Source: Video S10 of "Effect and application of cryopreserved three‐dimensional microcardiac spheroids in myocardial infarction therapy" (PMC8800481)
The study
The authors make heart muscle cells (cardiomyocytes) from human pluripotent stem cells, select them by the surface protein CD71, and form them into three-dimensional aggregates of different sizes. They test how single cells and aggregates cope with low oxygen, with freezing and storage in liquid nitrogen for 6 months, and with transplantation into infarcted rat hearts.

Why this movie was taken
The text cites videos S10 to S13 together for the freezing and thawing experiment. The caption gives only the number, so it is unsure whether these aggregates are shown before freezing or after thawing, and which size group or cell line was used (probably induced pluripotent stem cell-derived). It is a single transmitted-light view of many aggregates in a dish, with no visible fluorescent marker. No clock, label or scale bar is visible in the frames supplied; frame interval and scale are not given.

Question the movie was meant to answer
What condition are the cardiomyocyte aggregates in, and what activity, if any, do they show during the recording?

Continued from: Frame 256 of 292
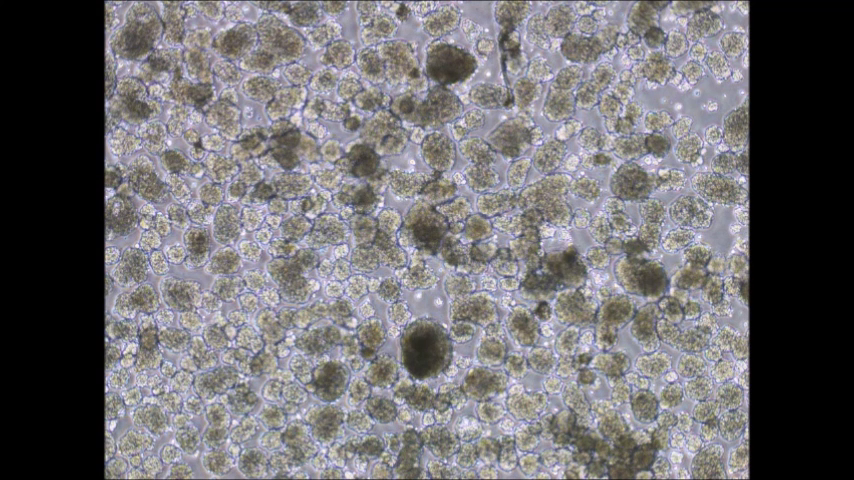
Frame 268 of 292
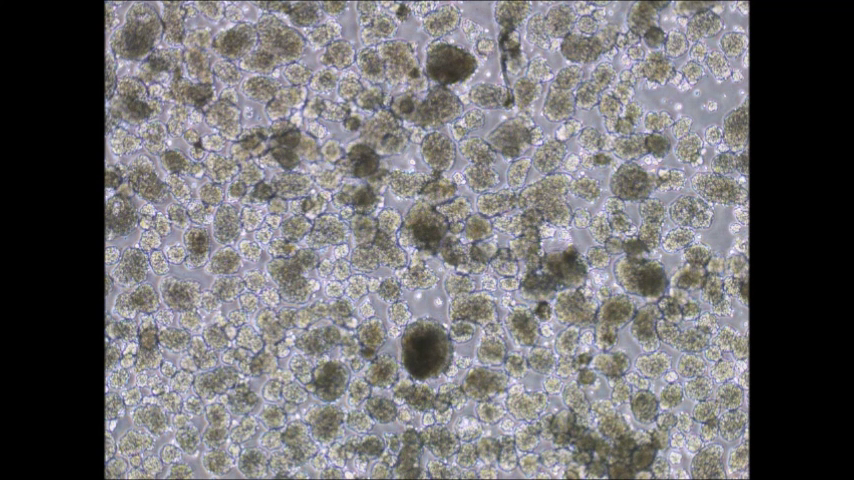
The small rounded aggregate near the right edge completes a strong beat, from about frame 256 to a peak near 259 and most of the way back by 268, with the large two-part aggregate moving alongside. This is 91 frames after its previous beat, and the visible relaxation makes it a true contract-and-relax cycle.

The dark rounded aggregate beside the upper-left pair contracts from about frame 260, so its slight change in shading accompanies real movement, and the aggregate in the left part of the culture twitches from the same frame. These two also started together near frame 164. Two coincidences still do not show a link, because their intervals are nearly equal and the first beats I saw from them began about eight frames apart.

The large dense spheroid starts its next beat near frame 264 and the dense cluster at the lower right near 265, both within their usual 45 to 50 frames. The central dark aggregate moves as well. Such repeated work needs ATP and functioning calcium handling, so these aggregates contain living muscle.

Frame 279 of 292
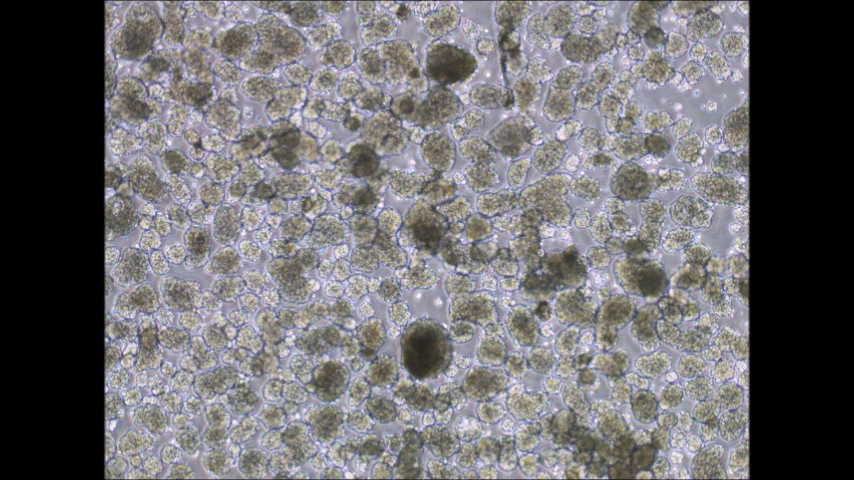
Many of the beats that began in the last interval now relax. The large dense spheroid returns to rest, the dense cluster at the lower right peaks near frame 271 and is well into relaxation by 279, and the dark rounded aggregate beside the upper-left pair recovers more slowly. The aggregate below the upright strand starts a new beat near frame 274, for the third time at an interval of 88 frames.

The lobed, pale aggregates between the central dark one and the large spheroid keep still because they are between beats: they contracted around frame 252 to 260. Quiet over a stretch this short is diastole and says nothing against their being contractile.

Granular detail across many unconnected aggregates becomes slightly crisper, which compression can explain; the beats differ from that by being local, repeated and directional, with each aggregate returning to where it began. The range of relaxation speeds probably reflects differences in calcium clearance or in how firmly each aggregate is held by its neighbours.

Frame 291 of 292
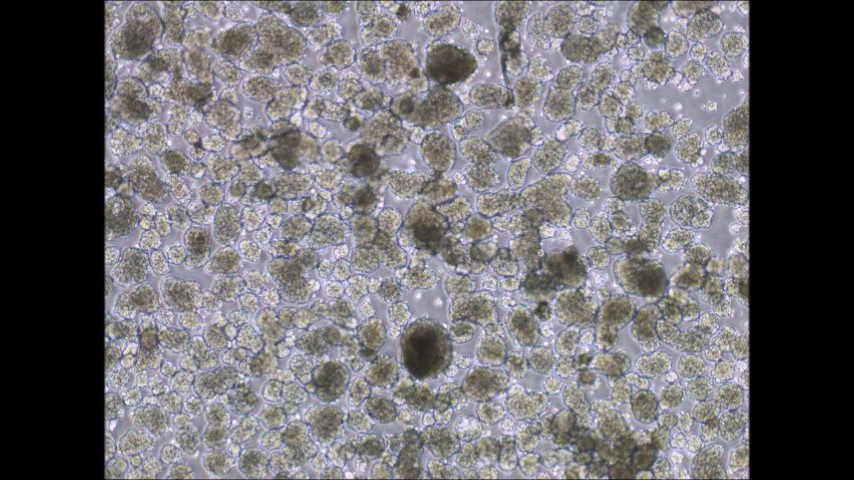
The aggregates are still beating when the recording ends. The broad three-lobed aggregate near the upper-left corner contracts between about frames 283 and 288, close to 100 frames after its last beat, and the very dark aggregate near the top is starting another contraction in the final frames. The aggregate below the upright strand relaxes, and the large dense spheroid rests between beats.

Across the movie the large spheroid gave six full beats about 45 frames apart, the very dark aggregate near the top kept about 49, the upper-left pair about 59, and many others 88 to 100. Each keeps its own phase, so the dish holds many small, separately paced pieces of heart muscle. In those that move, membrane excitation, calcium release, myosin force and relaxation must all be working. Some aggregates never moved measurably by themselves; they may be quiescent, too weakly contractile or dead.

The slower rhythm would be about 16 to 19 beats per minute if playback is 25 to 30 frames per second, a guess. Without knowing whether these aggregates had been frozen, the beating cannot yet be credited to survival of freezing.

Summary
Stem cell-derived cardiomyocytes are held in aggregates by cadherin junctions and are usually coupled by gap junctions. Spontaneous depolarization admits calcium, the sarcoplasmic reticulum releases more, and myosin shortens the sarcomeres, so a coupled aggregate twitches as a unit. This movie shows that happening in many aggregates, each on its own schedule.

The twitches are small, usually a percent or a few of an aggregate's width, but they recur at fixed places with a quick onset and a slower return. The large dense spheroid beats six times, starting near frames 41, 86, 130, 173, 218 and 264. The very dark aggregate near the top beats about every 49 frames, the group at the right edge and the upper-left pair about every 58, and many others every 88 to 100, including the dark group right of centre (frames 14, 109 and 206). About a third of the field, counting passively moved neighbours, follows a regular rhythm. Attached neighbours are tugged, while the loose bodies above the spheroid scarcely respond. Borders and most contacts persist; one loose body drifts slowly. Real elapsed time is unknown, and each distinct image is held for about two or three frames, so timings are good to about three frames.

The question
The movie answers most of the question. On condition, the aggregates are cohesive, with preserved outlines and no visible break-up from frame 1 to 291, and those that beat must contain living, excitable muscle with working calcium cycling. On activity, many contract and relax spontaneously and rhythmically, out of phase with one another. At 25 to 30 frames per second, a guess, the slower rhythm is about 16 to 19 beats per minute and the large spheroid's about 34 to 40. Stem cell-derived cardiomyocyte aggregates studied elsewhere beat at about 10 to 17 per minute five days after thawing (PMC12800097). Aggregates that did not move may be quiescent, too weak to resolve or dead. Because the movie may precede freezing or follow thawing, and no matched control is shown, it cannot show by itself whether freezing changed survival or beating.

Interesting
First, the rhythms fall into a faster group (about 40 to 65 frames) and a slower one (about 85 to 105). Size does not set them simply, since the fast group includes both the large spheroid and clusters of small aggregates. Different pacemaker currents or calcium handling could explain this; some slow aggregates could also be skipping every second beat, with low confidence. Combined voltage and calcium imaging would test it.

Second, the large dense spheroid has a nearly opaque centre and a paler rim, yet it beats regularly and shifts as one piece. Thickness probably explains the darkness. A poorly oxygenated or freeze-damaged core carried by a living rim remains possible, with low confidence. Viability-stained sections and optical sectioning with calcium dye would separate these.

Third, touching aggregates are not always electrically joined. Near the right edge, attached neighbours fire at different times and tug each other in turn (frames 165 to 181 and 237 to 259), whereas the broad pale aggregate right of centre and its column move together in every beat. Incomplete fusion, with adhesion forming before conduction, is plausible with moderate confidence. Connexin 43 staining and calcium imaging over hours would show whether contacts become conducting.

